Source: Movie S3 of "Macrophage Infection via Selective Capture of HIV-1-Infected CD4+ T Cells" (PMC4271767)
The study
The authors culture human monocyte-derived macrophages (MDMs) together with HIV-1-infected CD4+ T cells, and use live imaging, imaging flow cytometry and infection assays to study how the two cell types interact and whether virus can pass between them.

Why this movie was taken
It is one of three live-cell recordings of such cocultures. Here the T cells are primary CD4+ T cells from the same donor as the macrophages; the other two movies use a Jurkat T cell line. The T cells were exposed to a CCR5-using HIV-1 clone carrying the envelope of the transmitted/founder virus CH077 and encoding mCherry. Red is mCherry and marks infected T cells; macrophages and uninfected T cells carry no label and are seen only in the greyscale transmitted-light image. Single panel, red overlaid on grey. The printed clock (hh:mm:ss) runs from 0 to about 20 min over 35 frames, about 35 s apart on average. A scale bar is drawn, but its length is not given in the available text.

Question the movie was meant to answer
How, if at all, do macrophages interact with infected and uninfected primary T cells in the same culture?

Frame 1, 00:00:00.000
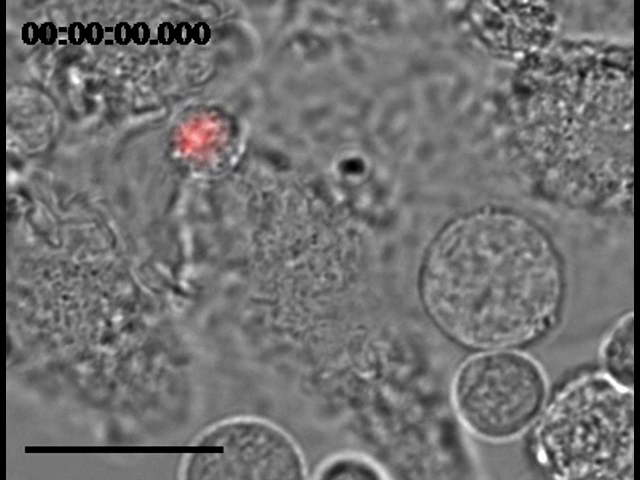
Macrophages and their own donor's CD4+ T cells share this dish, so any preference the macrophages show cannot come from a donor mismatch. Macrophages adhere, spread and probe their surroundings with actin-driven ruffles. They normally engulf dying or altered cells, which they recognise partly through exposed phosphatidylserine, and leave healthy lymphocytes alone. They also carry CD4 and CCR5, so HIV-1 Env on an infected T cell could engage them directly. The experiment asks whether macrophages ignore, touch, trade virus with or engulf T cells, and whether infection changes that choice.

At the start, one T cell is expressing mCherry, so it carries an active viral genome. It is compact and knobbly, probably stressed or dying, although this shape alone does not prove death. The flattened, granular, ruffled cells around it are probably macrophages. The T cell lies against or over their thin margins, with folds and a strand-like process close by, but a single plane cannot separate contact from overlap, and nothing shows it has been taken in. Several smooth, round unlabelled cells, probably mostly uninfected T cells, sit nearby. The largest could be a blast or a swollen cell. They provide the internal comparison, though a missing mCherry signal cannot exclude early infection.

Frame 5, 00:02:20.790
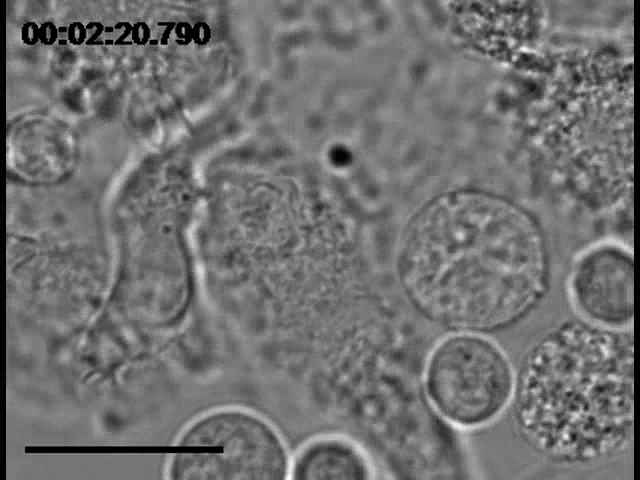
The infected T cell's compact body is lost as a neighbouring cell, probably a macrophage, takes on a clear elongated shape around that site. mCherry shrinks over the first 40 s and is nearly gone by 1:20, while a granular round body is still there. By 2:20 that body has flattened into a granular patch at one end of the elongated cell, whose other end carries spiky ruffles, a sign of active actin. The earlier "strand-like process" now looks like one margin of this cell.

This could be early engulfment, with the T cell drawn under or into the macrophage, but no closed phagosome is visible. Digestion is unlikely to explain the dimming: mCherry resists acid and proteolysis, and seconds are too short. Movement out of the focal plane, leakage from a ruptured cell or bleaching fit better. A faint mCherry spot near the ruffled end at 1:20 is gone by 2:20, so transfer is unproven. The unlabelled round cells stay round and unengulfed.

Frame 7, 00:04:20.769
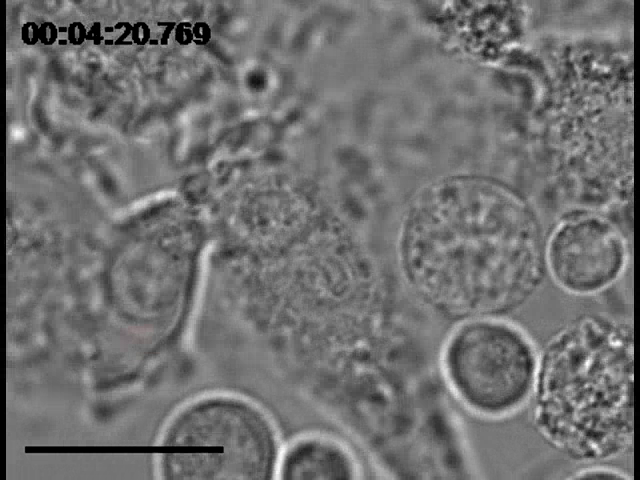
The elongated cell, probably a macrophage, is pulling in and reshaping rather than moving on. Its spiky front has become a smooth, rounded edge by 3:20, and its tail toward the cell behind it thins, leaving beaded remnants beside a blunt, shorter body by 4:20. This looks like actomyosin contraction with release of the rear attachment.

mCherry is still essentially undetected. A smear near the former ruffled end at 3:20 and 4:20 is only about a tenth as bright as the T cell was at 0:00, at the limit of what this display can show, so it cannot be read as returning T-cell material. A rounded inner body is now clear inside the cell. It is about as wide as a whole small unlabelled cell, which would suit a macrophage nucleus, although a T-cell blast's nucleus or a phagosome without visible label cannot be excluded. The elongated cell could even be the infected T cell itself, changing shape.

The unlabelled round cells shift, and one leaves the field, but none is visibly captured.

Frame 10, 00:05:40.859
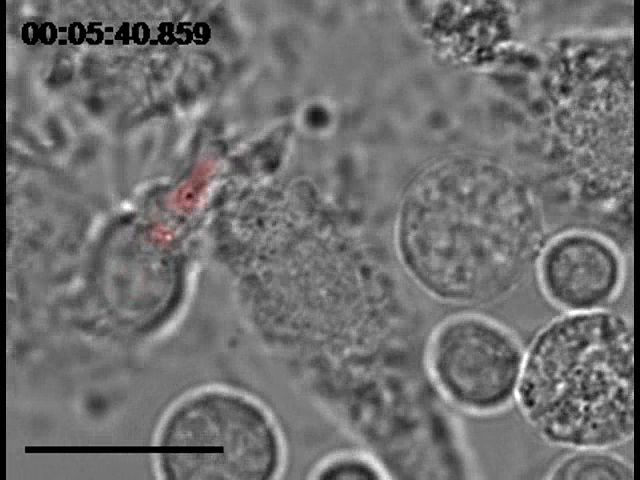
The infected material is being redistributed within this contact zone, or brought back into focus, rather than destroyed. mCherry returns clearly by 5:00 over part of the elongated cell's inner body and its rear neck, contracts to the neck by 5:20, and at 5:40 forms a streak along the strand behind it, plus a spot in the neck. New mCherry takes many minutes to mature, so existing protein must have moved or come into focus. Neighbouring round cells change their edge contrast over the same minutes, so the focal plane probably shifted and accounts for part of the return. The earlier loss was therefore not destruction or wholesale leakage.

The pale inner body is free of signal once the mCherry has withdrawn to the neck, so it looks more like a nucleus than a T-cell-filled phagosome. That leaves two readings: a macrophage with its nucleus ahead and T-cell material behind it, or the infected T cell itself, polarised with mCherry-bearing cytoplasm in a rear uropod. The inner body, about as wide as a whole small unlabelled cell, would be large for a T-cell nucleus unless the cell is a blast. Macrophage-like folds converge on a bright point beside the neck, perhaps an adhesion holding it there. The unlabelled cells remain round and uncaptured.

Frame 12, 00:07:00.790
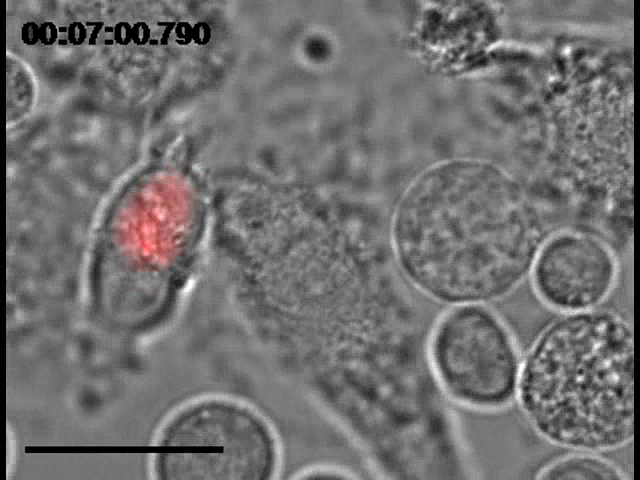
The infected material has gathered into a single compact body at the rear of the elongated cell, as that cell shortens into a smooth ovoid. By 6:20 the neck has broadened and mCherry forms an oval, which is fuller and brighter at 7:00. This is too fast for new synthesis, so material rounded up or came into focus. The trailing process retracts to a pointed tip with fine folds, suggesting actomyosin contraction.

This weakens the polarised T-cell reading: freely diffusing mCherry should spread through the cytoplasm and enter the nucleus, yet it stops sharply before the pale front and leaves an unlabelled rim. The ovoid covers about three times the area of the compact infected T cell seen at 0:00, whereas the mCherry oval alone is about the size of a small T cell nearby. I now favour a macrophage holding an infected T cell, or much of one, probably in a membrane-bound compartment. Overlap, a spread T-cell blast, or mCherry fused to a viral protein could mimic this.

An unlabelled cell bends against its granular neighbour and then becomes oval; none is engulfed.

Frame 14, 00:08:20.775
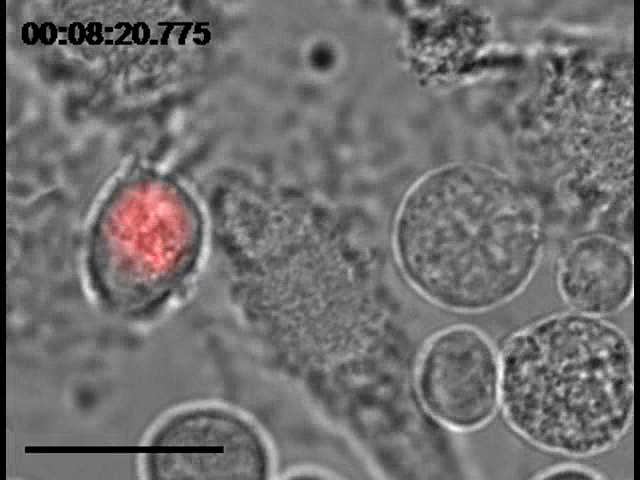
The mCherry-bearing cell continues to pull in, from a long ovoid to a blunter oval. Its length falls from about 1.7 to 1.4 times its width and its rear tapers less, while short folds or fibres still tether the rear. Cortical actomyosin contraction with loss of adhesion would explain this, whether in a macrophage or in a motile T cell that has stopped. mCherry brightens, broadens and reaches slightly farther toward the front, while the front itself draws back, so the pale cap narrows without filling.

The carrier's size limits its identity. It matches the largest unlabelled round cell, whose own type is unknown, and is far smaller than the spread macrophages, but it still covers about three times the area of the infected T cell at 0:00 or of a small unlabelled cell. A macrophage holding T-cell material therefore remains the better fit, with a large T-cell blast as the main alternative. Capture remains unproven, and the granular, probable macrophage beside it shows no cup closing around it.

Among the unlabelled cells, two separate from the largest round cell. The oval one stays flattened against its granular round neighbour, showing that contact can persist without visible uptake.

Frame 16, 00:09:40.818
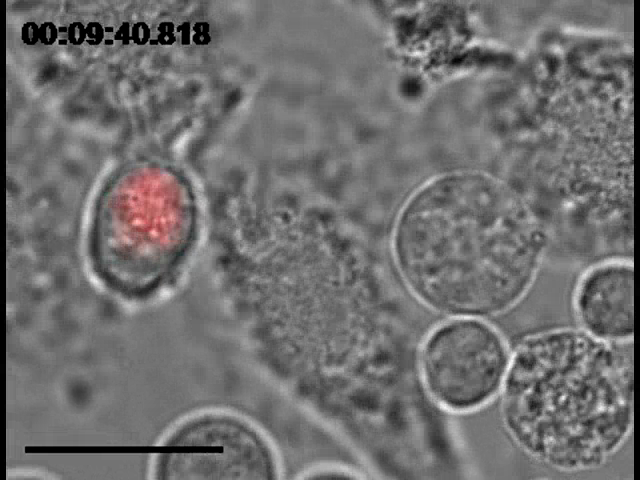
The infected T-cell material stays concentrated toward the tethered rear of its ovoid cell, beside the probable macrophage. The cell's front edge draws back slightly while the rear holds its place, and fine strands still run from the rear into the macrophage's ruffled margin. This suggests continued cortical contraction against an adhesive anchor, but retraction fibres and macrophage folds cannot be told apart here.

mCherry narrows and leaves a pale front, so the spread I reported at 8:20 did not continue. The asymmetry again fits either a T cell with a displaced nucleus or a macrophage holding T-cell material. The modest shrinkage is more likely a change of shape or focus than digestion. No cup advances around the cell.

The flattened unlabelled cell regains a round outline and its contact with the granular round cell narrows, while it also touches the largest round cell. It was therefore deformed reversibly, and these contacts have not led to visible uptake.

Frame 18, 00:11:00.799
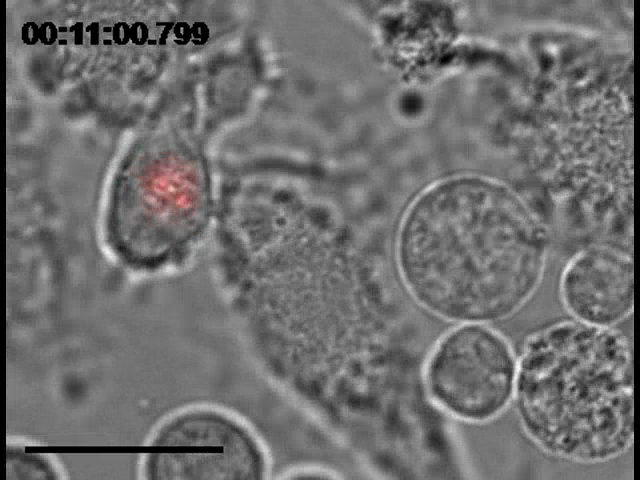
The infected-material-bearing cell is drawn toward the macrophage behind it, and the boundary between them becomes harder to trace. Its front and outer side withdraw toward the tether while the unlabelled cells do not share this movement, so it is probably traction or contraction rather than drift. At the same time a smooth lobe swells out beside the tether, probably an actin-driven macrophage ruffle. By 11:00 its edge runs into the ovoid cell's flank, and the ovoid's rear now opens into the tether region.

This modestly favours a macrophage engaging the infected cell, or the ovoid being a macrophage lobe that already holds T-cell material. A T cell re-extending its own rear, or simple overlap, could look the same, and no closed cup is visible.

mCherry becomes smaller, dimmer and patchier; defocus, bleaching or redistribution explains this better than digestion within 80 s. The small unlabelled cell becomes slightly angular between its neighbours but remains outside them.

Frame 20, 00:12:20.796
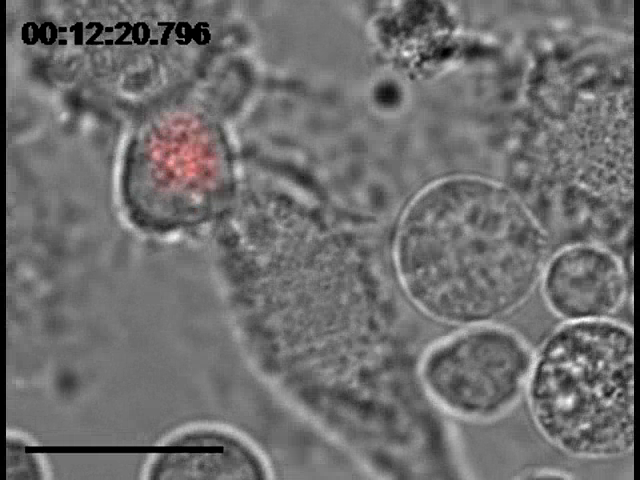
The infected-material-bearing cell is being hauled up against the granular macrophage behind it, and its narrow tether is becoming a broad, blunt contact. It shortens from a tapered ovoid to a dome, and its free front advances toward the macrophage while the large unlabelled cell barely moves. Local traction or contraction therefore still explains this better than drift. mCherry broadens and brightens and now reaches close to the contact, leaving a pale cap at the free end. This recovery argues against digestion or lasting bleaching at 11:00; redistribution or focus probably caused the dimming.

The side lobe shows a separate edge by 11:40 and then shrinks, so it was probably a transient ruffle rather than the advancing arm of a cup. A ring-like structure appears in the macrophage, perhaps a vacuole or macropinosome, but it holds no detectable mCherry. Firm adhesion or early uptake both fit; no closure is visible.

The small unlabelled cell briefly extends a blunt point, then becomes oval, so it is probably alive and motile, and it remains outside its neighbours.

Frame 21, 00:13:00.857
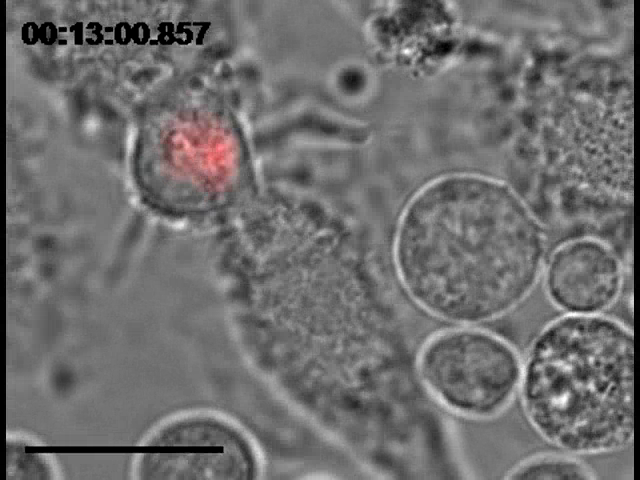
The infected-material-bearing cell keeps being drawn into the macrophage behind it, and its flank now also presses against the elongated granular cell alongside. Its free end withdraws while the large unlabelled cell stays put, and fine strands appear where that edge had been. These are probably retraction fibres, which would mean the edge was stuck down and is being pulled off by contraction, though new thin protrusions could look similar.

Where the cell meets the macrophage, the rounded side lobe has collapsed into small beads, supporting a transient ruffle, while a neighbouring fold swings outward, so the actin there remains active. The rear outline now merges with macrophage cytoplasm. mCherry shifts toward one flank and has pale material on most sides. That modestly favours T-cell material inside a macrophage lobe, but a T cell with a displaced nucleus, or overlap, still fits. No cup or closure is visible.

The unlabelled cells keep their smooth outlines and remain outside their neighbours.

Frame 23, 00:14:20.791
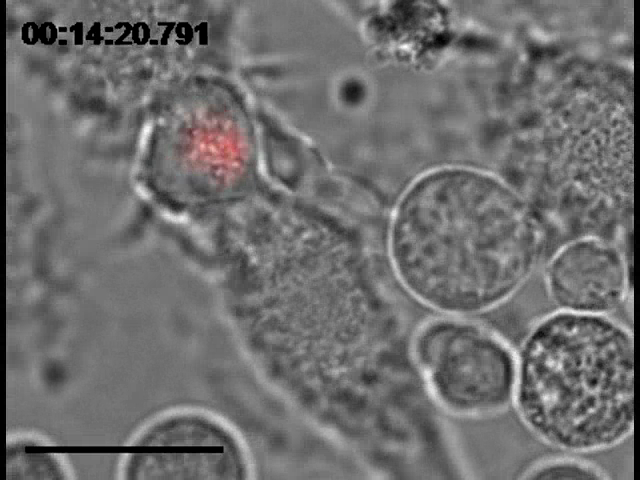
The infected-material-bearing cell is becoming bound to the elongated granular cell, probably a macrophage, through thin membrane sheets on both flanks. The outward fold collapses against its flank by 13:40, then a triangular veil spreads from there and reaches the edge of the large unlabelled cell. A second veil bridges the opposite flank by 14:20. Such fast turnover suggests actin-driven lamellae, probably from a macrophage, though their owner is unclear.

The flank outline runs into the granular cell, but a fine boundary still crosses between them. This could be a macrophage wrapping the infected cell, or the rounded end of one macrophage already holding T-cell material; no closure is visible. mCherry stays compact and off-centre. Its total falls by about a third, nearly all after 13:40, which is no more than its earlier reversible swings and is not evidence of digestion. The rear merging I reported at 13:00 was partly a matter of focus or overlap, since a clear edge has returned along much of it.

The small unlabelled cell develops a crescent-shaped lobe, perhaps a bleb or lamella, but remains unengulfed. The veil shows that contact is not exclusive to the infected cell.

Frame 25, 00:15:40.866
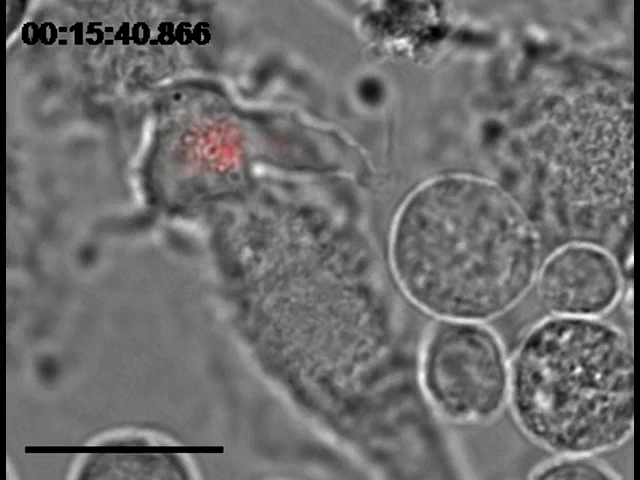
The cell carrying the infected material now sends a broad, actin-driven lamella along its flank. At 14:20 a bright edge still separated the veil from this cell. By 15:40 most of that edge has gone and the veil's upper margin runs on from the cell's own outline, so the veil, whose owner I left open, is probably its own protrusion. The link toward the large unlabelled cell thins at 15:00 and has let go by 15:40, so that contact was a brief touch.

A faint mCherry patch appears in a lens-shaped thickening of the veil at 15:00 and weakens by 15:40. Soluble mCherry entering a T cell's thicker protrusion would do this. But the main signal stays compact, granular and sharply off-centre while the cell opens into the lamella, which modestly favours a macrophage holding T-cell material in compartments. No cup or closure is visible.

The small unlabelled cell loses its crescent lobe by 15:00, then becomes oval, still outside its neighbours.

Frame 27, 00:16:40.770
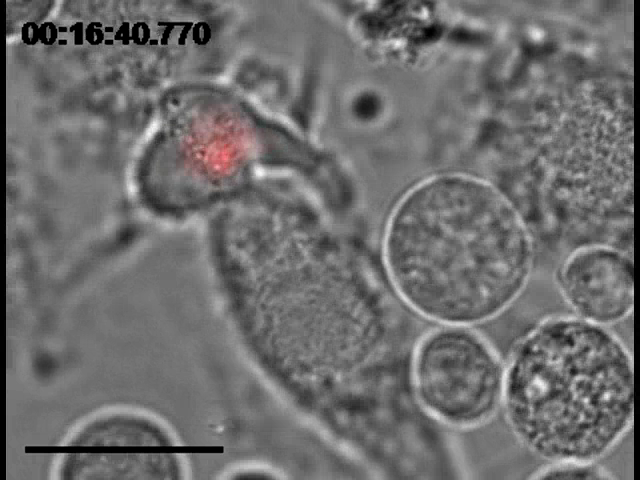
The cell carrying the infected material folds its broad lamella into a thick arm that curves down beside the elongated granular cell. The veil is still broad at 16:00; by 16:40 it is narrow and blunt-tipped, probably because its thin sheet contracts and rounds up. The body also becomes smoother and rounder on the far side, while a long strand, perhaps a retraction fibre, runs outward from it.

A clear boundary now separates this cell from the granular one, which weakens my suggestion that it is that macrophage's rounded end. The arm rests beside the macrophage rather than wrapping anything.

mCherry stays concentrated near the arm's base, and the faint patch inside the arm disappears as the arm thickens. Freely soluble mCherry should fill it, so confined T-cell material inside a macrophage is modestly favoured, though focus could hide weak signal.

One small unlabelled cell becomes pointed toward the largest round cell at 16:00, then separates from it by 16:40; the other rounds up. Both remain unengulfed, so these contacts are reversible.

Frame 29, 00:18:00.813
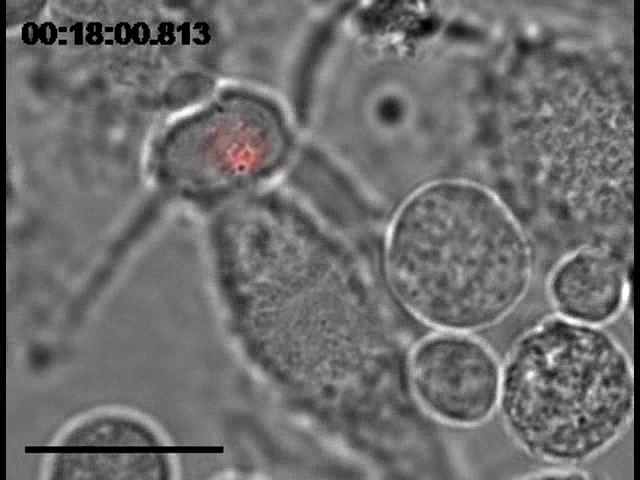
The cell carrying the infected material rounds into a compact oval while long processes reach out on either side of it, a multipolar form that suits a probing macrophage better than a lone T cell. The arm lengthens and flattens along the granular cell until it reaches the large unlabelled cell. Its root pinches to a neck by 17:20, and a distinct edge separates it from the body by 18:00. It may still be joined out of focus, or it may belong to another cell.

On the opposite side, a thick, straight process fills in progressively outward. I called it a retraction fibre, but this advance fits an extending process better, probably driven by actin or microtubules along an existing strand.

mCherry is broad at 17:20, then smaller and dimmer by 18:00, with a granular focus toward the arm; focus or repacking could explain this. None is detectable in either process, so no transfer is seen. The confined signal still modestly favours a macrophage holding T-cell material, although the uptake itself was not seen.

The unlabelled cells touch and shift but remain unengulfed.

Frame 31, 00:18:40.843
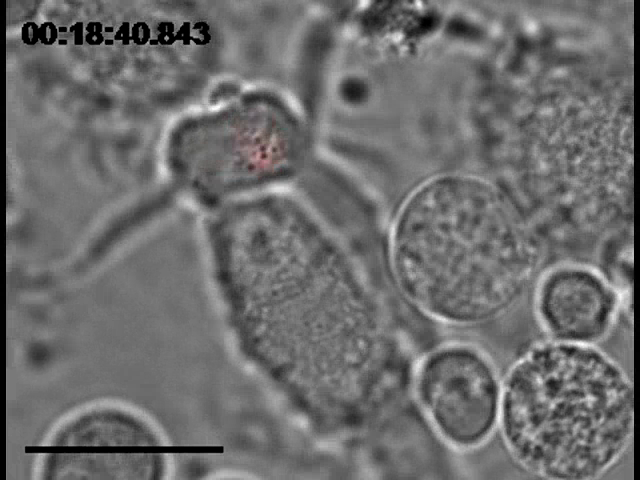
The cell carrying the infected material is creeping toward its arm side, with the arm leading and the outer process trailing. Both ends of the body advance by about a quarter of a T-cell diameter in 40 s while the large unlabelled cell stays put. The arm's outer edge now runs on from the body's flank, so the separating edge at 18:00 did not last and the arm is probably this cell's own pseudopod, lying between the granular macrophage and the large unlabelled cell. The process on the other side goes from straight to bowed and its outer end swings away from its earlier line. That looks like lost tension or partial release of the tip, so the advance I described at 18:00 has not continued. New thin strands fan out near the arm, but their owner is unclear.

mCherry spreads at 18:20, then drops to less than a quarter of that by 18:40, in a patch at the arm-side end among several dark granules. Granules clustered with confined signal would fit T-cell material in macrophage vesicles, but T cells also gather organelles in a uropod, so this does not settle identity. The drop is too fast to read as digestion; neighbouring outlines also lose contrast, so defocus probably contributes.

One small unlabelled cell elongates to a blunt point and becomes oval, still touching the granular round cell but separating from the largest. The other rounds up. These cells look motile, and none is engulfed.

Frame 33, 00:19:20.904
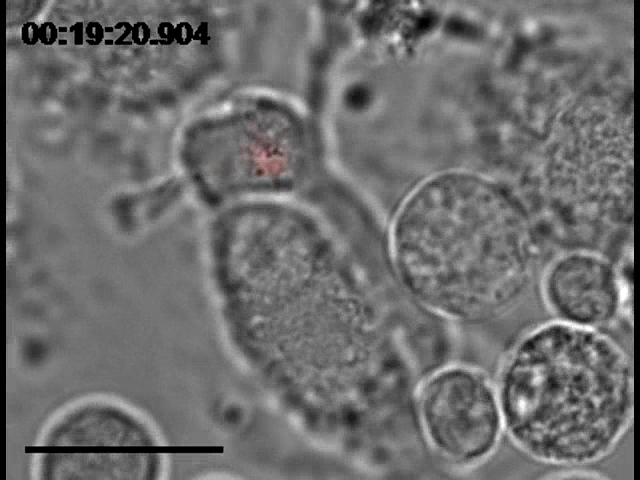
The cell carrying the infected material gives up its outer foothold while its arm pushes on. The process I saw swing loose at 18:40 curls into a hook by 19:00, and by 19:20 has shortened to less than half its length, ending in a forked knob. Curling before shortening suggests its tip lost adhesion and slack membrane and cytoskeleton were then drawn back, probably by actomyosin. On the other side, the clear, organelle-poor arm lies between the granular macrophage and the large unlabelled cell, and from 19:00 a rounded edge, probably its tip, appears beyond that cell near a small unlabelled cell. The rear of the body advances toward the arm while its arm-side end moves less. Extension at one end with retraction at the other is directed crawling, which fits a macrophage but also a motile T cell. The strands fanning near the arm fade, so they were brief protrusions or retraction fibres.

mCherry stays almost constant in total while drawing into a slightly tighter patch among the dark granules, and is absent from the arm and the withdrawing process. This confinement still modestly favours T-cell material held in a macrophage, without showing uptake, transfer or digestion.

The granular round cell shifts against one small unlabelled cell, broadening and flattening their contact; both small cells keep intact outlines and remain unengulfed.

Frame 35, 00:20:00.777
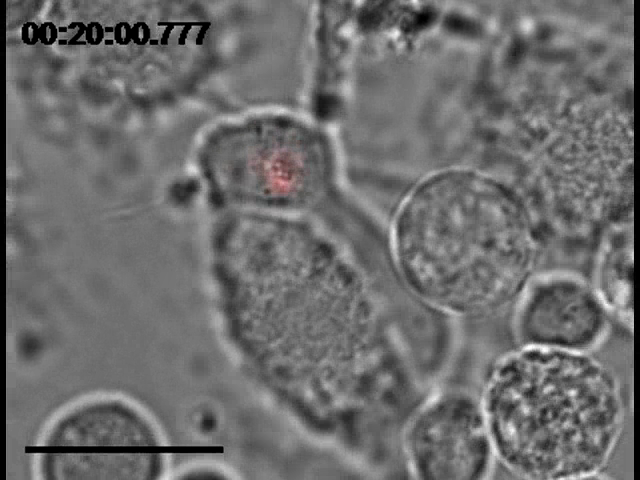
The cell carrying the infected material finishes withdrawing its outer process and moves toward its arm. The forked process becomes a stub by 19:40 and a dark knob against the body by 20:00, with a thin line, probably a retraction fibre, where it had reached. The body shortens as its rear advances, supporting actomyosin pulling against adhesion on the arm side. The arm now looks like one continuous pseudopod, about three small-T-cell diameters long, wedged between the granular macrophage and the large unlabelled cell with a rounded tip beyond them. It slides past the large cell without wrapping it. A dark particle also comes to rest on a strand near the body, but nothing shows it being captured.

mCherry travels with the cell as a compact, granular patch and does not fill the cytoplasm or the arm. Its total recovers by about half from 19:20, so part of the late dimming was reversible. The confinement still modestly favours a macrophage holding T-cell material, though an infected T cell remains possible.

The granular round cell and its small unlabelled neighbours shift together; one small cell flattens broadly against it while keeping its own outline. The movie ends with prolonged, active contact around infected material and no visible uptake of unlabelled cells, but one infected cell, without an observed engulfment, cannot establish selectivity, digestion or viral transfer.

